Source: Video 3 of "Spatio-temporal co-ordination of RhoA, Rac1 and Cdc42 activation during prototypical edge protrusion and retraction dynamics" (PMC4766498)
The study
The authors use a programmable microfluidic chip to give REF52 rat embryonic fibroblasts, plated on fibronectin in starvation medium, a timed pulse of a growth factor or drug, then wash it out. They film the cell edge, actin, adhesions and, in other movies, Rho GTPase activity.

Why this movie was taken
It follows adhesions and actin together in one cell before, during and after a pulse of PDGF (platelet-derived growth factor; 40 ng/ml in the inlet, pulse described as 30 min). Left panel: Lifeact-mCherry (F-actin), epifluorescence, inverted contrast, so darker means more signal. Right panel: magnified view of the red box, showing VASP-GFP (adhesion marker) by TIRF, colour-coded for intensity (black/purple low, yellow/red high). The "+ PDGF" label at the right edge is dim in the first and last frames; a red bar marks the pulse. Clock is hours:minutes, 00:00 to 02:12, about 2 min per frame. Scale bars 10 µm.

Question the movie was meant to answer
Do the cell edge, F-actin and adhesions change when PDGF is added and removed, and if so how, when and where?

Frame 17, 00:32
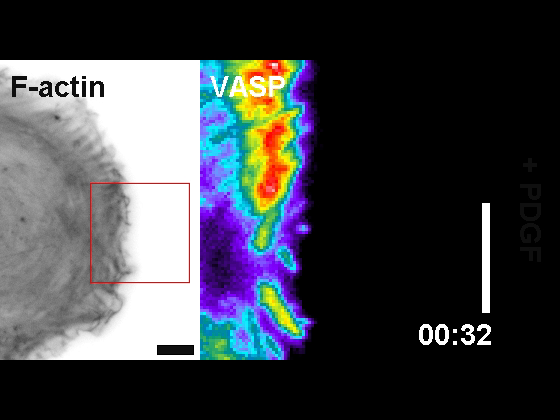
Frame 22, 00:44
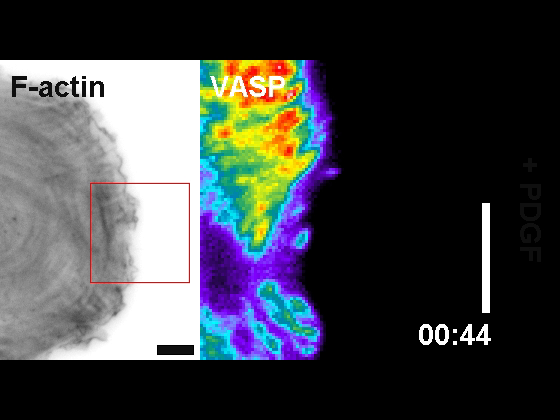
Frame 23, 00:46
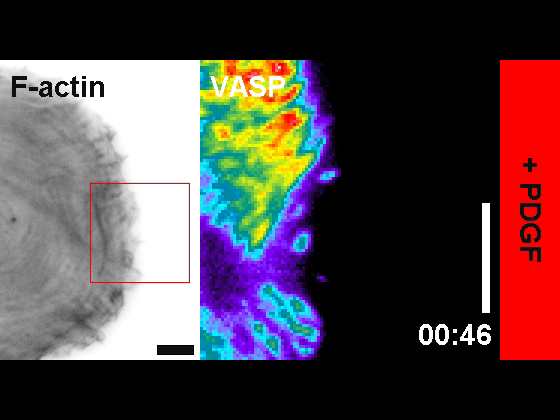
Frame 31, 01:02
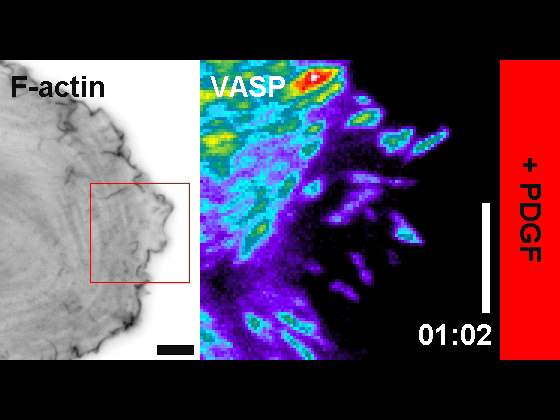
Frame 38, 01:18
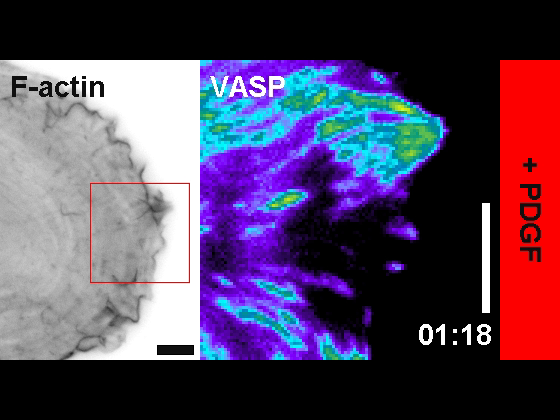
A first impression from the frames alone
Large old adhesions lose VASP in the first frame interval after PDGF, while small outer adhesions keep it. Seen: between 00:46 and 00:48 the fan falls from high to low-mid intensity. Over the same interval the small adhesion near the membrane and the small projection beside the fan hardly change, and the outer end of the lower adhesion becomes slightly brighter. The diffuse cytoplasm also dims, so part of the fall is general, but a uniform optical loss should have dimmed the small sites too. The loss comes before the clear edge advance at 00:50-00:56. Inference: the first step of the response may be selective release of VASP from mature, bundle-linked adhesions, freeing VASP or lowering their load before protrusion, rather than a consequence of protrusion. VASP leaving adhesions when myosin is inhibited is known from other work; selectivity by age or size within 2 min of PDGF is not explained by the background.

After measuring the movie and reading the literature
PDGF dimming follows position, not adhesion size
In the one cell filmed, the adhesion marker dims sharply within about two minutes of the growth factor, but how much it dims depends mainly on distance from the cell edge and includes areas almost without adhesions, so the movie does not show that large old adhesions lose it first.

The deciding controls do not exist in this paper: no second adhesion marker or membrane reference under PDGF alone, no mock medium switch in TIRF, and one PDGF cell with VASP. Adhesion age was not measured. Within those limits, the first reader's dimming is real but the selective reading is not supported.

In the first interval after PDGF the VASP fan loses about 30%. Of five outer sites, two hold or brighten and three fall by 12% or more. The dot that held at 82 is down to 50 one frame later.

The comparison confounds size with position. The zone almost without adhesions loses proportionally most, about half, though a clipped floor may exaggerate this. Retention falls from about 1.0 near the edge to 0.65-0.70 beyond five micrometres. At 3.5-5 um dim and bright pixels keep the same fraction. In 51 adhesions size has no effect and the contrast effect spans zero. One old adhesion dims at its inner end and brightens at its outer end.

Some measurements lean the other way. Beyond 4 um, bright adhesions keep 0.66 against 0.82 for dim ones, and large ones 0.69 against 0.83. By frame 29, when the edge is advancing, contrast does predict loss. Distance is not significant per adhesion after background subtraction (all). As a positive control, the same method finds contrast-dependent, but not size-dependent, loss in one Y-27632 cell.

The cause of the graded fall is untested. A focus or cell-height change around the two-minute pressure step is possible: two later drops with the same distance profile reversed in the next frame. But only four of nine other drops match, no matching drop precedes PDGF, and eleven ordinary steps also match, so I no longer call it an artefact. A graded biological relaxation fits about as well: the fall does not rebound, actin fades too, and ruffles are present in the same frame. The fall therefore cannot be placed before the protrusive response.

The paper reports a general VASP decrease on PDGF (six cells) and prints this cell at 00:48, without sorting adhesions by size, age or position. Its summary scheme keeps some interior focal adhesions during PDGF protrusion. The nearest other work I read shows VASP leaving relaxed adhesions early with Y-27632 and VASP behaviour varying with edge distance at steady state. What is left as new is a position-graded fall in one cell, with its mechanism unknown.

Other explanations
1. Selective release from large, old adhesions in the first 2 min: about 10%. For: fan falls while 2 of 5 outer sites hold; beyond 4 um bright keep 0.66 against 0.82 and large 0.69 against 0.83; by frame 29 bright adhesions have lost more. Against: no size effect and a contrast interval spanning zero at 23->24, positive brightness slope at fixed distance, dark zone falls most, the old lower adhesion splits by position. Positive control: in Y-27632 (1 cell, 49 adhesions) the same measurement finds contrast-dependent loss, -0.33 [-0.42, -0.23], but no size effect there either (0.03 [-0.05, 0.12]).

2. Within the position-graded reading, graded biological relaxation or optical height/focus change: about 35% each, not separable here.

3. Delayed selectivity: bright adhesions lose more over about 12 min (frame 29), not in the first frame. About 15%. For: contrast -0.31 at frame 29. Against: protrusion is under way by then, and regression to the mean is uncontrolled.

4. Uniform illumination change, bleaching or display change alone: about 3%; the change is not uniform and some edge sites brighten.

The first-frame readings 1, 2 and 4 and a remainder are alternatives; 3 can coexist with 2.

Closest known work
Nearest: PMC4766498 (source, opened): same cell, general VASP loss on PDGF.
PMC3767655 (passages opened): Y-27632 in HeLa JW; VASP and zyxin leave first (tau 7-8 min), peripheral and central adhesions analysed separately. Same: early VASP loss on relaxation. Differs: drug, not PDGF; slower.
PMC6639384 (passages opened): VASP and zyxin more dynamic with larger bound fractions near the edge. Same: position matters. Differs: steady-state, no stimulus.
PMC3459943 (passages opened): EGF in MKN1 cells; central zyxin adhesions disassemble as peripheral ones form. Differs: EGF, zyxin, no 2 min timing found.
PMC3726642, PMC12386929: search abstracts only.
Left as new: only the position-graded shape of the first-frame fall in 1 cell, cause unknown; not a claim of size selectivity.

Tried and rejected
My earlier label 'artefact' is withdrawn: a check of all 63 transitions shows the matching profile is not specific. The earlier r values came from a few drops chosen by eye; a check replaces them. The first per-adhesion regression was contaminated by timestamp and scale-bar pixels and is replaced by a check. Rejected: lateral drift and actin blur, duplicate frames, additive offset over the fan. Actin and TIRF do not share a frame-to-frame gain (correlation -0.05 before and -0.29 after PDGF). Washout is no clean mock switch: VASP +8, -24, +16%; actin log change -0.20 then +0.13.

